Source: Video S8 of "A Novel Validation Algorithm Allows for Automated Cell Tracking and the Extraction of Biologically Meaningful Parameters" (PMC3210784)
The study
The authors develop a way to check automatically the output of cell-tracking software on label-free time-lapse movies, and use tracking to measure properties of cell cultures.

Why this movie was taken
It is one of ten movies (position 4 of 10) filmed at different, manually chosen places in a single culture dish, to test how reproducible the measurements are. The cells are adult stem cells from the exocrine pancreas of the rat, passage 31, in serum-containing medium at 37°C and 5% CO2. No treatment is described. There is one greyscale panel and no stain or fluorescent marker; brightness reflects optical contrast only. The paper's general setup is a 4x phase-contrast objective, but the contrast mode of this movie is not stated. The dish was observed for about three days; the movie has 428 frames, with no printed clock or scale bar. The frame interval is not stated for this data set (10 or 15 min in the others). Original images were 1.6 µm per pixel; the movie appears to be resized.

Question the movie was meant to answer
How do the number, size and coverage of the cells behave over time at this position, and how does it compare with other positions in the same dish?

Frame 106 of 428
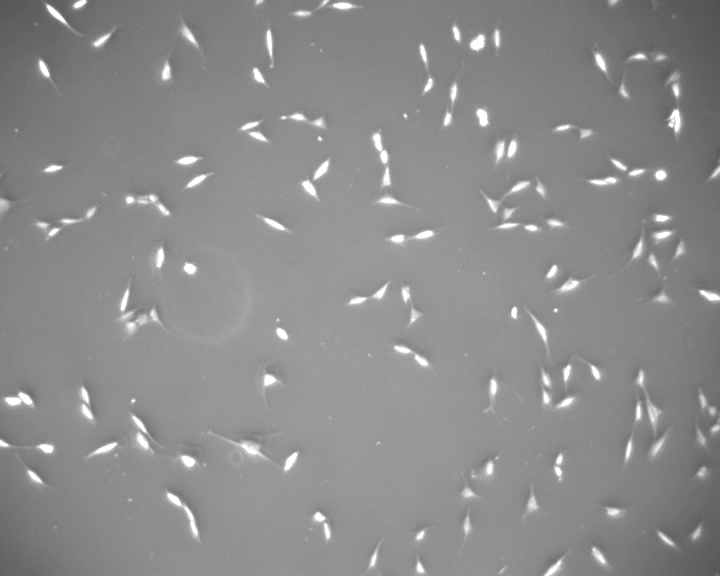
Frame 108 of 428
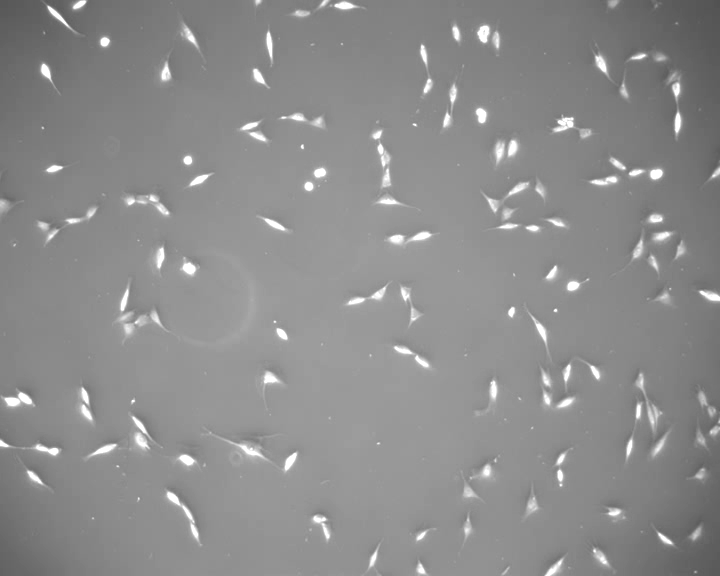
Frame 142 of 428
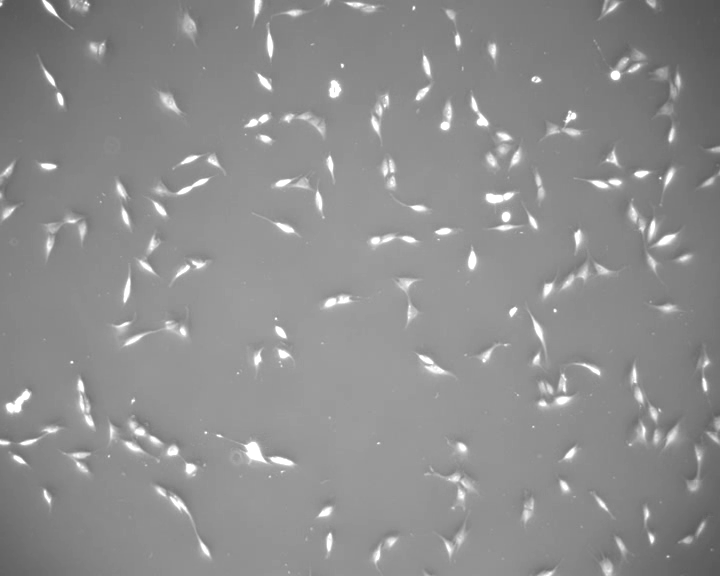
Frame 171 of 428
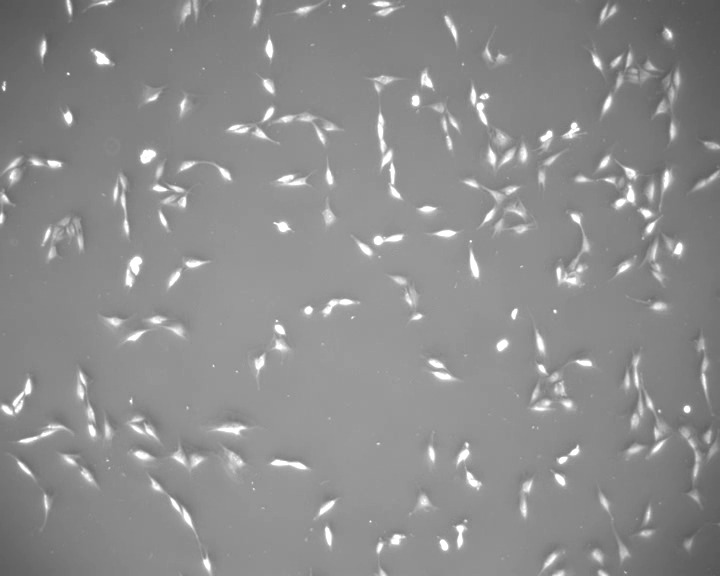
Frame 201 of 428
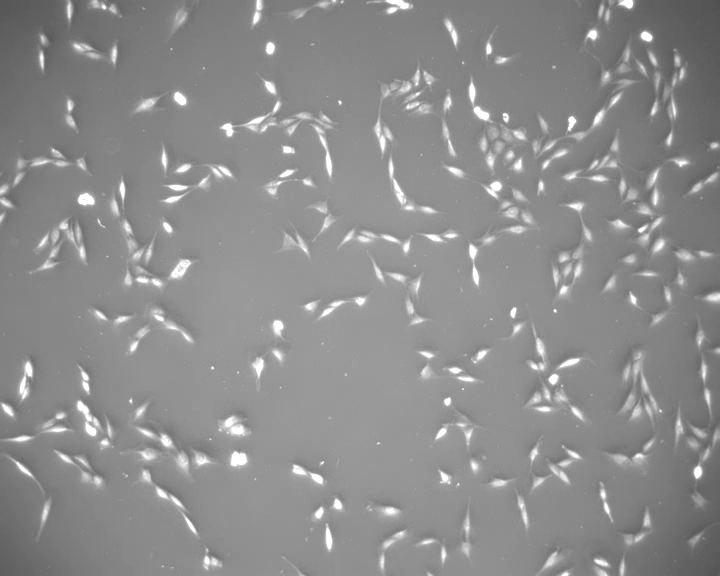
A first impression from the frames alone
One family divides in repeated, loosely synchronous rounds that look faster than the population's doubling. In the sampled frames, a thick spindle (about 74) becomes a pair (86–110). One of the pair is a sphere at 123, and four flat cells sit there by 135. Several round again at about 184–196, at 257–269 and, at the upper edge, at 318–319. The last three rounds are spaced roughly 60–70 frames apart, against about 90 frames for the whole field to double in the same period. If the lineage is continuous, this family is a fast, heritable clone whose clock stays loosely in phase for several generations, offset by slow lineages elsewhere. The alternatives are immigrant cells counted as family and chance clustering of mitoses.

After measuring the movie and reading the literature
Cell family divides in step, at ordinary speed
All descendants of one rat pancreatic stem cell divided in loosely matched rounds through three tracked generations, but at a cycle of about 66 frames that is typical of this dish, so there is no evidence of a specially fast clone.

Two tests the claim needs were not possible: mother-daughter inheritance of cycle length (too few pairs) and an unbiased set of complete control lineages. The verdict against a fast clone rests on a small, trackable control sample and on the field-wide timing of mitoses.

The rounds themselves are real. The founder rounds at frame 41 and leaves two sisters by about 44, which then lie together and look like one thick spindle. Those split at 124 and 126-127. All 4 of 4 daughters split between about 185 and 195, and all 8 of 8 granddaughters between about 246 and 271. No immigrant is needed up to frame 271. After 300 the layer is too dense to name individuals, so the reader's last round is unconfirmed.

The family is not shown to be fast. Its mean intervals were about 81, 66 and 66 frames. Eight cells of other families cycled in 49-78 frames, mean 60; this sample leans fast, and two slower cells of uncertain parentage were left out. Across the field, mitoses near an earlier one are scarce 31-48 frames later and in excess at 55-72; both exceed 100 permutations, with or without the family. Position 3 agrees. Position 5 shows the scarcity, but its later peak is within the permuted range, as is the peak for the left half of this field taken alone.

Nor is a shared clock needed. The spread of splits grows from about 3 to 10 to 24 frames. Drawing independent cycle times from the controls gives rounds at least as tight in 18% and 25% of simulations. Control sisters differed by 5, 7 and 21 frames. Common birth explains the loose phase; inherited cycle length may help but is unproven here.

Field doubling takes about 76-107 frames in this period, longer than the cycle. Slow, non-dividing or lost cells would explain it; that cause is inferred. The paper has the same gap, a 12 h life time beside a 20 h doubling. It plots cycle times for these ten positions, mostly 10-15 h, against about 11 h here if frames are 10 minutes. Its tracked tree is balanced, and Video S4 steps through 2, 4, 8 and 16 cells before loosening. Fig S1 shows only smooth growth curves.

Stepwise colony growth with synchronised cousins and correlated cousin cycles are established in other cells. What remains new is one well-seen example.

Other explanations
(1) Fast heritable clone: about 5%. For: 14 of 14 divide. Against: two successive mean intervals of 66 match the field repeat, controls are not slower, and the first round took 80-83 frames. Not fully excluded, because no unbiased control tree was made and heritability was not tested. (2) Immigrants counted as family: under 2% through f271, followed continuously; likely to confuse any count after f300. (3) Synchrony from inherited cycle length, beyond shared birth time: plausible from the literature but not needed here (18% and 25%). Control sisters differed by 21, 7 and 5 frames, so synchrony is variable. (4) Local signalling or density: not separable from kinship; about 10% as a contributor. (5) Detector artefact: affects the first lag bin (double detection), not the eye-tracked family.

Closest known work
Nearest: PMC3210784 (source, opened), same cells: balanced tree, sibling symmetry, cycle-time distributions; differs in not describing this family or cousin phase. PMC13473582 (opened): human bone marrow stromal colonies, 32 lineages to seven generations, growth in steps 2, 4, 8, 16 with synchronised cousins, beyond an independent-division model; I could not show that excess here. PMC7018508 (opened): cycle lengths correlate among sisters, cousins and second cousins in neuroblastoma and mouse ES cells. PMC12271079: search summary only. What is left as new: only the description of this one family.

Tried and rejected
Left out of the control list: daughters that merged into groups (parent near (203,177)) and cells of the (546,376) group with uncertain parentage, dividing at about f205 and f217, which would lengthen the control mean. One detected 'mitosis' at (536,63) was a floating body. Generation-5 identities were unassignable. Mother-daughter correlation not computed: too few pairs. My first reading that the zero-lag and repeat peaks were significant in all three movies was too strong and is corrected by a check. A literature search for mitotic clustering in culture gave nothing relevant.

